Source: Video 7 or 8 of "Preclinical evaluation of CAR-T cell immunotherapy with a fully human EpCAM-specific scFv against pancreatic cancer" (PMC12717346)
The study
The authors build two CARs from the same fully human anti-EpCAM antibody fragment, one with a CD28 and one with a 4-1BB costimulatory domain (28 CAR and BB CAR), put them into primary human T cells and test them on pancreatic cancer models.

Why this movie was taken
It belongs to a specificity test in 3D culture. EpCAM-positive BxPC-3 pancreatic cancer cells (GFP, green) and EpCAM-negative hTERT-HPNE normal pancreatic duct cells (RFP, red) were mixed 5:1, 3,000 cells per well, and left 1-2 days to form a spheroid. Effector T cells were then added at 4 per target cell. They carry no stated fluorescent label. Single panel: bright field merged with green and red; overlap looks yellow. Imaged in an Incucyte every 4 h for 3 days; the printed clock runs from 0 d to 3 d. Scale bar 600 µm. The file numbering does not settle which CAR was used.

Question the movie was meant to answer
How do the green and red cell populations of a mixed spheroid each change over time when CAR-T cells are present?

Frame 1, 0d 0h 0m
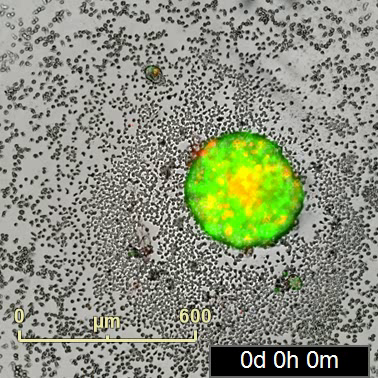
The BxPC-3 carcinoma cells and hTERT-HPNE duct cells have built one compact microtissue about 400 µm across, and the T cells around it have just been given access to it. Each CAR-T cell carries an antibody fragment that binds EpCAM, an epithelial surface adhesion protein. In other work, CAR engagement triggers signalling through CD3ζ and the costimulatory domain, then perforin and granzyme release, cytokine secretion and proliferation. The HPNE cells lack EpCAM, so the test is whether killing stays with antigen-bearing cells or spreads to these neighbours through cytokines, death ligands or collapse of the shared tissue.

At this point the spheroid looks intact: GFP from BxPC-3 cells fills it to a smooth, well-defined edge, as expected of the 5:1 majority. HPNE cells, reported by RFP, form scattered clusters, a larger central group and a small patch at the margin. Their overlap with GFP probably reflects cells stacked through the spheroid's depth, not cells carrying both reporters. The small unlabelled round cells, presumably T cells, lie mostly dispersed as single cells across the well floor, with only some touching the spheroid's edge and no large clusters. I see no clear sign of killing yet, so this serves as the baseline for both populations.

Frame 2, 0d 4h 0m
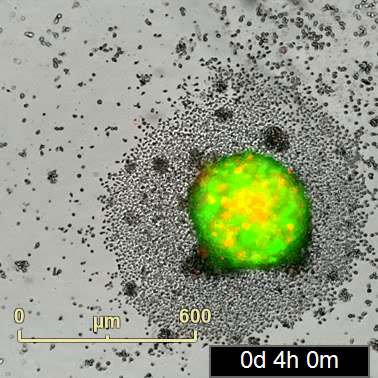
The T cells have massed around the spheroid within 4 h and begun to aggregate. Much of the outlying floor has emptied, while a dense carpet about 900 µm across now surrounds the target tissue. Crawling and chemokine attraction could contribute, but a gathering this fast and roughly circular is probably mostly cells settling down a curved well floor, so it does not by itself show EpCAM recognition.

The compact T-cell clumps, the largest about 80 µm wide, are more suggestive. In other work, activated T cells adhere to one another through LFA-1 and ICAM-1. Some clumps may instead surround stray target cells, since the small satellite fragments are no longer where they were.

At the spheroid, dark cell masses press against the lower margin, which has flattened, and the rim looks less crisp, consistent with T cells attaching, though focus could also soften it. GFP and RFP remain strong and the diameter is still about 400 µm, so neither population shows clear loss: contact is established before any visible bulk killing.

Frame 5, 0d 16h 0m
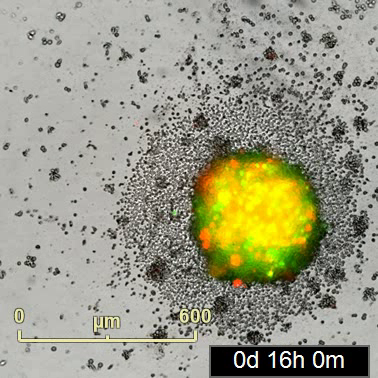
The two target populations are starting to diverge: BxPC-3 cells are losing ground in the outer shell while the HPNE signal spreads. Over these 12 h the GFP-only territory steadily gave way to a broad core of overlapping GFP and RFP. Overlap means mostly added RFP rather than lost GFP, so the core carcinoma cells have not clearly declined. HPNE growth, reporter build-up or cells moving toward the imaged face could all contribute, and a similar core RFP rise occurs in the companion well that appears to hold control T cells, so it needs no CAR attack.

The better hint of killing is the rim, where GFP has dimmed by about a quarter since 4 h, bright rounded BxPC-3 spots appear and HPNE cells stand out as discrete bodies. This fits T cells attacking EpCAM-positive cells from the surface inward. Dark T cells covering the edge could also mute GFP, but the apparent control spheroid keeps a bright rim inside an equally dense T-cell carpet. The spheroid has widened slightly, to about 440 µm, and turned angular, perhaps from loosening or infiltration, so bulk collapse has not begun.

More T-cell clumps dot the thinning carpet, a few with faint RFP. The lower margin became rounder at 8 h but squared off again by 12 h and stays flat, with dark cells at its corners, so T cells probably keep reshaping that side.

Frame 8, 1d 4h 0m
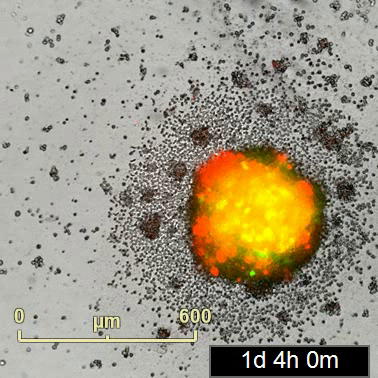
BxPC-3 cells are now disappearing from the outer shell while neighbouring HPNE cells persist, the pattern expected of EpCAM-directed killing. Over these 12 h the GFP-rich lower and right-hand rim faded steadily to a dim, brownish band, leaving one bright, rounded GFP spot, possibly a dying cell. HPNE patches along both flanks enlarged and became nearly pure RFP, so GFP is now low there. Covering T cells could dim GFP, but shading alone fits poorly with RFP staying bright in the same rim.

The core still carries strong GFP and RFP, so carcinoma cells survive where T cells have probably penetrated less. The spheroid remains about 450 µm across: killing, if that is the cause, has not broken the tissue apart, and HPNE and infiltrating T cells may be holding its volume.

More T-cell clumps now show faint RFP, perhaps from HPNE debris or autofluorescence. A weak signal in T cells could therefore contribute to the RFP rise, which should not be read as HPNE proliferation alone.

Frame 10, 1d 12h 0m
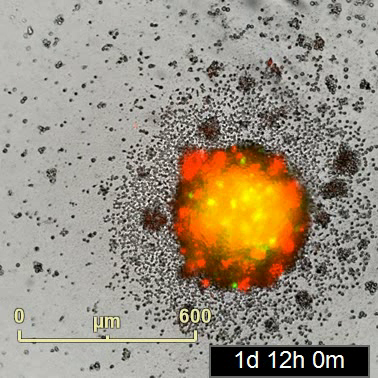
The CAR-T attack seems to be reaching inward from the shell, with BxPC-3 signal now falling in the core too. Over these 8 h the bright GFP-rich centre contracts and shifts toward RFP dominance, and the last greenish rim turns darker and browner. Because RFP was already strong in the core, this shift points to falling GFP, unlike the RFP gain at 16 h. Killed carcinoma cells leaking or degrading GFP would explain it, although infiltrating T cells, focus or rotation could contribute.

HPNE cells persist beside this loss as bright clusters that increasingly stand out at the margin, arguing against extensive bystander killing so far. They probably become exposed as BxPC-3 cells around them vanish. The spheroid stays roughly 460–490 µm across, so GFP loss still outpaces any physical disassembly.

The compact GFP spot at the lower margin persists throughout, so it may be a surviving cell or a stable remnant; the earlier suggestion of a dying cell remains unproven. Nearby T-cell clumps consolidate, consistent with continued activation but not proof of it.

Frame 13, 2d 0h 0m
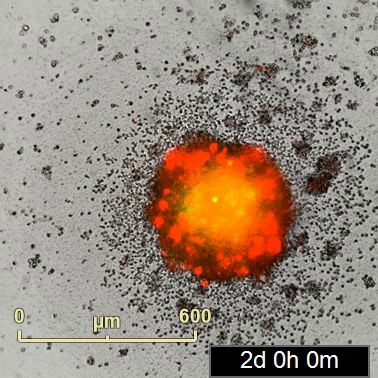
BxPC-3 cells keep losing ground in the core, now their last stronghold. Its bright GFP points fade progressively across the 12 h, while the GFP-rich zone shrinks steadily by about a quarter in width, from roughly 320 to 240 µm, and turns more RFP-dominant, leaving one prominent point and a few weaker ones. Continued CAR-T killing is the likeliest cause, though a thickening T-cell layer would also weaken GFP more than RFP, because green light scatters more. The lower-margin GFP spot vanished within 4 h, so it was not a stable remnant.

HPNE clusters remain bright and almost encircle the core, again arguing against broad bystander killing. Some form smooth bodies about 30 µm wide, perhaps small aggregates or stressed cells, and saturated RFP could hide modest losses.

The spheroid reaches about 490–500 µm as its dark, faintly RFP-positive shell widens. T-cell clumps beside its left and upper edges disappear as separate bodies, probably merging into that shell, while two clumps on the right coalesce. Recruited T cells may therefore replace the volume of lost carcinoma cells.

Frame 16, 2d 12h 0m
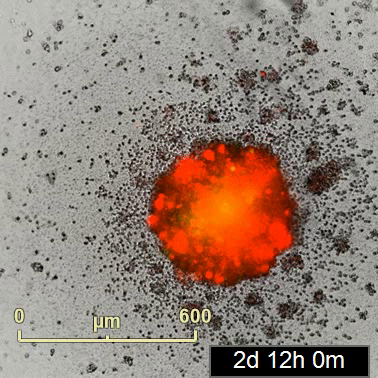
BxPC-3 cells are still being lost from the core at nearly the same steady pace, without the tissue breaking up. The brightest GFP point vanishes within 4 h, and core GFP roughly halves over the 12 h into a weak, smooth haze, leaving one small clear point toward the upper margin and a dim patch on the left flank. Because fewer carcinoma cells remain, an undiminished fall is a larger share of the survivors, giving no sign here that killing is exhausted. Because RFP is near saturation in the core, the shift toward RFP mainly reports falling GFP. The haze may be deep surviving carcinoma cells or GFP retained in debris, so clearance cannot be called complete.

HPNE cells hold or gain territory: two clusters at the lower right merge within 4 h into one mass that now reaches the margin, and RFP fills darker tissue below the core. Growth, aggregation or unmasking could each contribute, but bystander loss is not evident.

The spheroid stays about 490–500 µm wide and its dark shell thins at the lower right, which weakens a thickening T-cell layer as the main cause of GFP loss. The paired T-cell clumps compact into one.

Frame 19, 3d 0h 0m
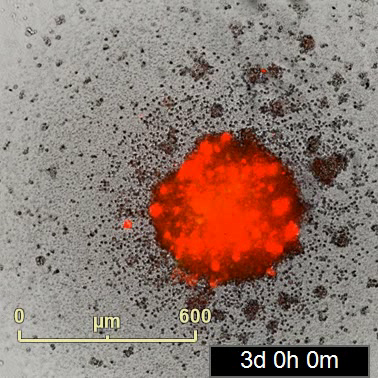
The BxPC-3 population is now close to undetectable while HPNE cells still fill the microtissue, the split expected of EpCAM-directed killing. The core's GFP haze fades steadily over these 12 h to a bare trace. The small GFP point near the upper margin outlasts most of it, drifting outward until 2d 20h, then vanishes in the last 4 h, perhaps a carcinoma cell dying or moving out of view. A second spot on the right flank shows only at 2d 16h. A fainter point on the left side of the core is still present at the end, so at least one remnant, a survivor or GFP-bearing debris, remains, and eradication is not proven.

HPNE clusters rearrange: those at the upper left join into a band, while the lower-right mass separates into distinct bodies, so its earlier merging was not lasting. One RFP body at the left margin appears to detach by 2d 20h and moves further out, and ragged RFP material gathers at the lower edge. This suggests shedding or limited HPNE damage, but no broad bystander loss. The spheroid remains about 500 µm wide. In the companion well that appears to hold control T cells, GFP instead rises to saturation and the spheroid stays round, so T cells without the CAR, culture time or bleaching do not explain this loss.

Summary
CAR-T cells bind EpCAM on carcinoma cells; in other work this triggers perforin and granzyme release. Here, unlabelled cells, presumably T cells (probably the BB CAR, judging from the order of the paper's movie files), met an intact mixed spheroid about 400 µm across at 0 h and massed around it by 4 h, probably largely by settling down the curved well, since apparent control T cells gather the same way; some formed clumps. By 16 h GFP from BxPC-3 cells had dimmed at the rim, while RFP from HPNE cells had spread through the core. By 1d 4h the outer shell had lost most GFP but kept bright HPNE clusters. Core GFP, already slipping, fell clearly by 1d 12h; its zone shrank from about 320 to 240 µm by 2d 0h, and by 2d 12h only a haze and a few weak spots remained. At 3d 0h GFP was a bare trace with one faint point, while RFP still filled a spheroid about 500 µm wide. The sequence fits T cells killing antigen-bearing cells from the surface inward and sparing most EpCAM-negative neighbours, although individual kills were not resolved.

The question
The BxPC-3 population falls almost to nothing, while the HPNE population persists and its signal occupies more of the spheroid. The movie answers this clearly for the carcinoma cells and partly for the duct cells. The 0 h and 3d 0h frames show the split; 16 h, 1d 12h and 2d 0h show its inward course. In the companion well that appears to hold control T cells, GFP rises by about 40% instead, so the loss depends on the CAR-T cells, assuming that file is the control. RFP rises in both wells, but at the rim it roughly doubles here and declines in the control, as expected if HPNE cells are unmasked or expand where carcinoma cells vanish. Because RFP nears saturation, proliferation cannot be separated from unmasking or reporter build-up, and modest HPNE losses could be hidden. Weak residual GFP could also be masked.

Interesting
First, the spheroid widens by roughly a quarter while losing its majority population. The apparent control widens by about a sixth with its carcinoma cells growing, and a GFP-only spheroid, apparently without HPNE cells, also widens after CAR-T cells remove its GFP. HPNE growth is therefore not required, and T-cell accumulation is a likely contributor (widening: confident; cause: moderate). Labelled T cells and confocal sections of cleared spheroids, with cell counts, would test this.

Second, carcinoma cells survive longest in the core. This could reflect slow T-cell penetration, weaker killing in a hypoxic centre or retained GFP in debris (pattern: fairly confident; cause: low). Sections stained for CD3, granzyme B, cleaved caspase-3 and hypoxia would test it.

Third, T-cell clumps form away from the spheroid, some coalesce, and many gain faint RFP. Clumps are far fewer and smaller in the apparent control, which links clumping to CAR activation. Their RFP may be HPNE debris, live HPNE cells or autofluorescence; a faint RFP tinge also appears among the control T cells (clumping: confident; RFP source: low). CAR-T cells without targets and RFP-negative HPNE cells would separate activation from background, and flow cytometry of clumps would identify the RFP carriers.

